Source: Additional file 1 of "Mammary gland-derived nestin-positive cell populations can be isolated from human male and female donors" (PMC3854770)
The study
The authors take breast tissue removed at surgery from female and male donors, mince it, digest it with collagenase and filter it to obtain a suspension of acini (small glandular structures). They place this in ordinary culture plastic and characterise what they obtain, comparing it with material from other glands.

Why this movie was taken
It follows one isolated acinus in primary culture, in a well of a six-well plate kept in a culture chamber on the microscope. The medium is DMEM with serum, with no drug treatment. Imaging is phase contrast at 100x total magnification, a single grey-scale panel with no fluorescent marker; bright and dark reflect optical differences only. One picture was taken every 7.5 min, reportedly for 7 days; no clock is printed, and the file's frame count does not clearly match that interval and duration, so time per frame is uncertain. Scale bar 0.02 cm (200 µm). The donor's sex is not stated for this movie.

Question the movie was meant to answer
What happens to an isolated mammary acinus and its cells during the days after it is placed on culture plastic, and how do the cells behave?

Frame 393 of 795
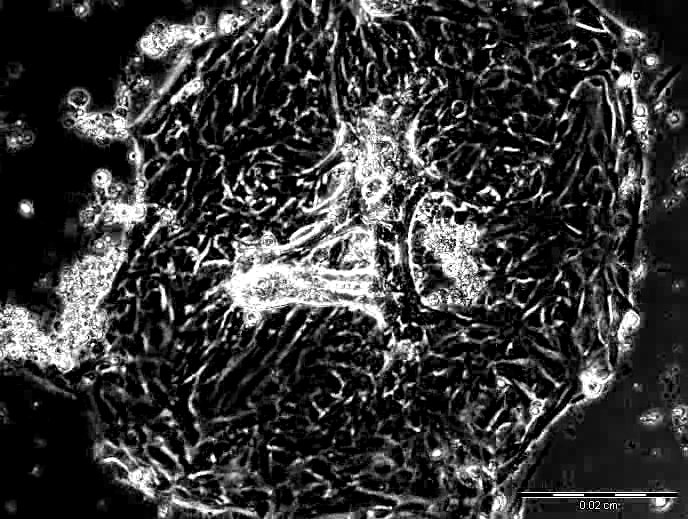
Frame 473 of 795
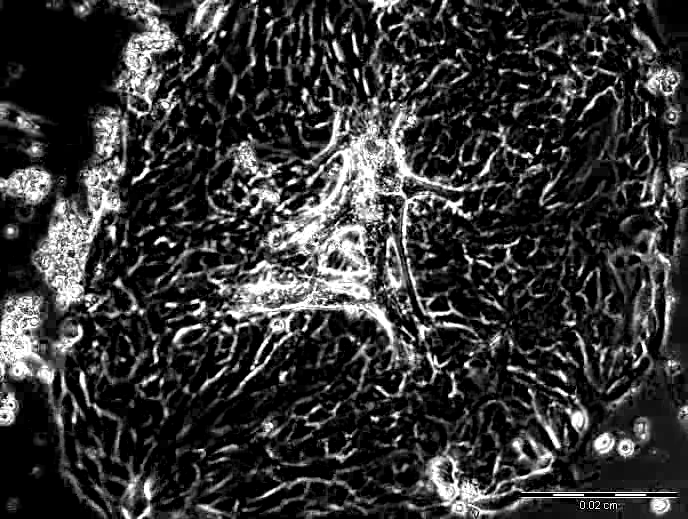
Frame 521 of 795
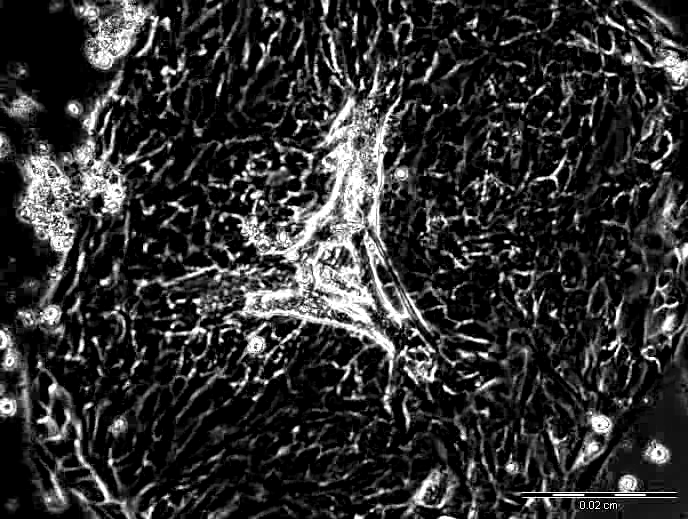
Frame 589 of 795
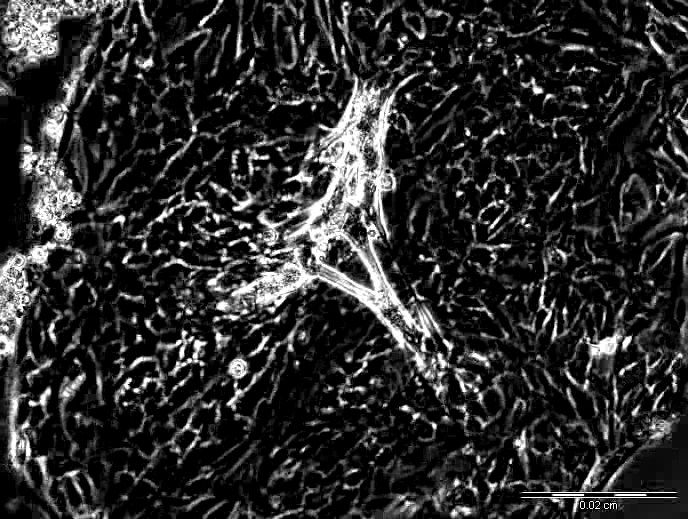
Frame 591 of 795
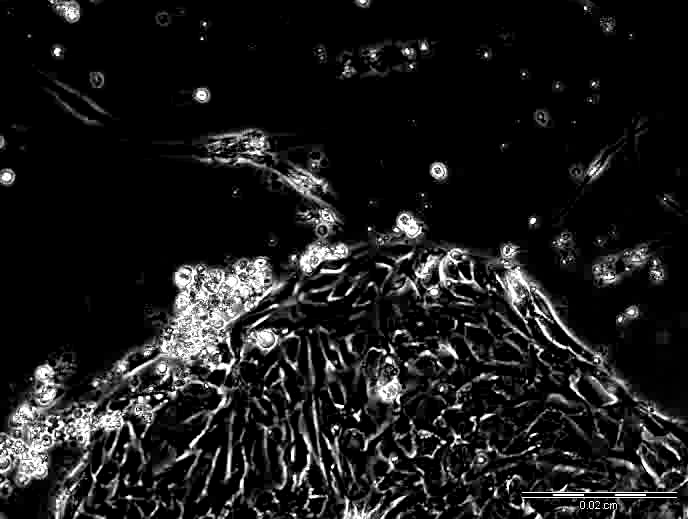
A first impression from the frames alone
The acinar core becomes a long-lived, three-armed tension-like truss that fails in abrupt steps. The core does not simply flatten away. It becomes straight strands with concave edges; a side branch vanishes quickly after frame 500, and the edge joining two arms gives way by frame 568, leaving a straight-sided V. Straightness, concave edges and sudden loss fit contractile bundles pulled between anchors. The contractile myoepithelial layer known from tissue is one possible source, with residual matrix fibres or stromal cells as alternatives. Phase contrast shows neither force nor cell type.

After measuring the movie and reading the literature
Breast tissue core jumps when a strand breaks
As a fragment of human breast gland flattens into a cell sheet on plastic, its leftover core becomes a web of strands; two strands were lost within about 15 minutes each, and after one of the two losses the core sprang away as if it had been held under tension.

First, what is missing: the movie has no cutting experiment, inhibitor or stain, so force generation and cell type are untested. It is one acinus with two events, and only one gives recoil of the main core.

When a piece of human breast gland settles on plastic, cells crawl out and the piece flattens. The source paper describes this as disintegration and cites a similar melting in pancreas. Here the leftover core becomes a web of straight strands with concave edges, joined to the surrounding sheet at a few points.

Two strands are lost abruptly, and the first reader's times can be tightened. The right branch is there at frame 507 and gone at 509; the lower edge strand is intact at 561 and gone at 563. Matching Fig 2 by eye gives about 7.5 min per frame, so each loss takes no more than about 15 min.

The key test is whether the rest of the core moves. After the first loss it does. In that step 35 of 44 core blocks move at least 4 px away from the lost branch, against 1 of 35 in the monolayer on the other side. No other step among 78 comes close, except for weak movement just before and after. The core travels about 12 px, roughly 15 um, slowing with a time constant near 23 min, and stops. That is how a stretched, viscoelastic tissue behaves when a holding strand lets go.

The second loss is weaker evidence. The outline jumps 17-22 px, but mostly because the next strand inward is uncovered. Tissue beside the gap moves (13 of 24 and 11 of 25 blocks), two thick ends remain, and the inner core does not jump (0 of 54), though it drifts about 6 px afterwards.

Other results count against a simple picture. The far anchor side of the first branch shows no spring-back (0 of 30, 11 untrackable). A 2 px shift and a bright body come one sample before the loss, so a rounding or dying cell may have been the trigger. Much remodelling between events is gradual, and the left arm survives as a stub. Stage movement is excluded.

Active contraction is likely but leftover matrix could recoil too. Myoepithelium is one candidate only; the core was never stained.

Fig 2 prints the shapes before and after at 6 h spacing without comment. Stretch, failure and recoil are known in single cells on fibres, and contractile bulk over spreading sheets in aggregates. What is left as new is one natural strand failure with recoil in a mammary acinus core: a new case of a known kind.

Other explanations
1. Rounding, death or detachment of the strand's cell triggers release in event 1 (about 35%; compatible with stored tension). For: bright body at the root at 505-507, rounded bodies at 509, early 2 px shift. Against: this alone does not explain about 12 px of directed movement without tension.
2. Passive tension in leftover collagen or basement membrane stretched by the outgrowth (about 25%). Nothing in the movie excludes it.
3. Failure at an anchor rather than mid-strand. Undecided for event 1; event 2's two ends favour mid-strand.
4. Event 2 is only a thin outer strand or cell withdrawing, with no load on the core (about 40% for that event). For: 0 of 54 inner-core blocks jump. Against: both sides of the gap move, and the inner core drifts about 6 px up afterwards.
5. Gradual flattening made to look sudden by skipped stills (under 3%): both changes take one decoded step.
6. Stage jump, refocus or splice (under 3%): no global shift at 507 or 561, while the real stage move at 589-591 is detected; monolayer quiet.

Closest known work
Nearest opened: PMC6414652 (passages): actomyosin-dependent stretch of fibres, then adhesion failure and sudden recoil that moves single cells. Same: slow loading, abrupt failure, recoil. Differs: single mesenchymal cells in synthetic fibres.
PMC11285874 (opened, passages): spreading aggregates with an outward monolayer and inward contractile flow. Same: contractile bulk over a spreading sheet. Differs: no strand network or rupture in the passages read.
PMC6834294 (opened, passages): contractile cells tear a cell-Matrigel layer into a network, slowed by blebbistatin or Y27632. Differs: Matrigel, cell lines, no single-strand recoil in the passages read.
PMC4812326 (abstract only): tension and viscoelasticity of single stress fibres. PMC10805323, PMC8115695 (abstracts only): contractility and tension in mammary organoids in gels.
Rapoport et al. on pancreatic acini, cited by the source, was not found and not read.
Left as new: one natural strand failure with recoil in the residual core of a human mammary acinus on plastic; ten searches found no report of it.

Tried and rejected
Reading the event 2 boundary jump (17-22 px) as core recoil was rejected: 0 of 54 inner-core blocks moved 4 px or more. Looking for spring-back on the far anchor side of event 1 found none (0 of 30, 11 untrackable). Dense optical flow returned no numbers and was replaced by block matching. Whole-frame differencing shows no peak at either event. An automatic right-edge trace was unstable through clipping. Gradual flattening and stage shift were rejected. Fixed core boxes over 148 steps (frames 293-589) gave only 507 and 561 as median steps of 3 px or more, but medians over fixed boxes can miss small strand losses. The lower-core median at 561 (3.2 px) is led by blocks near the break, as a check shows.

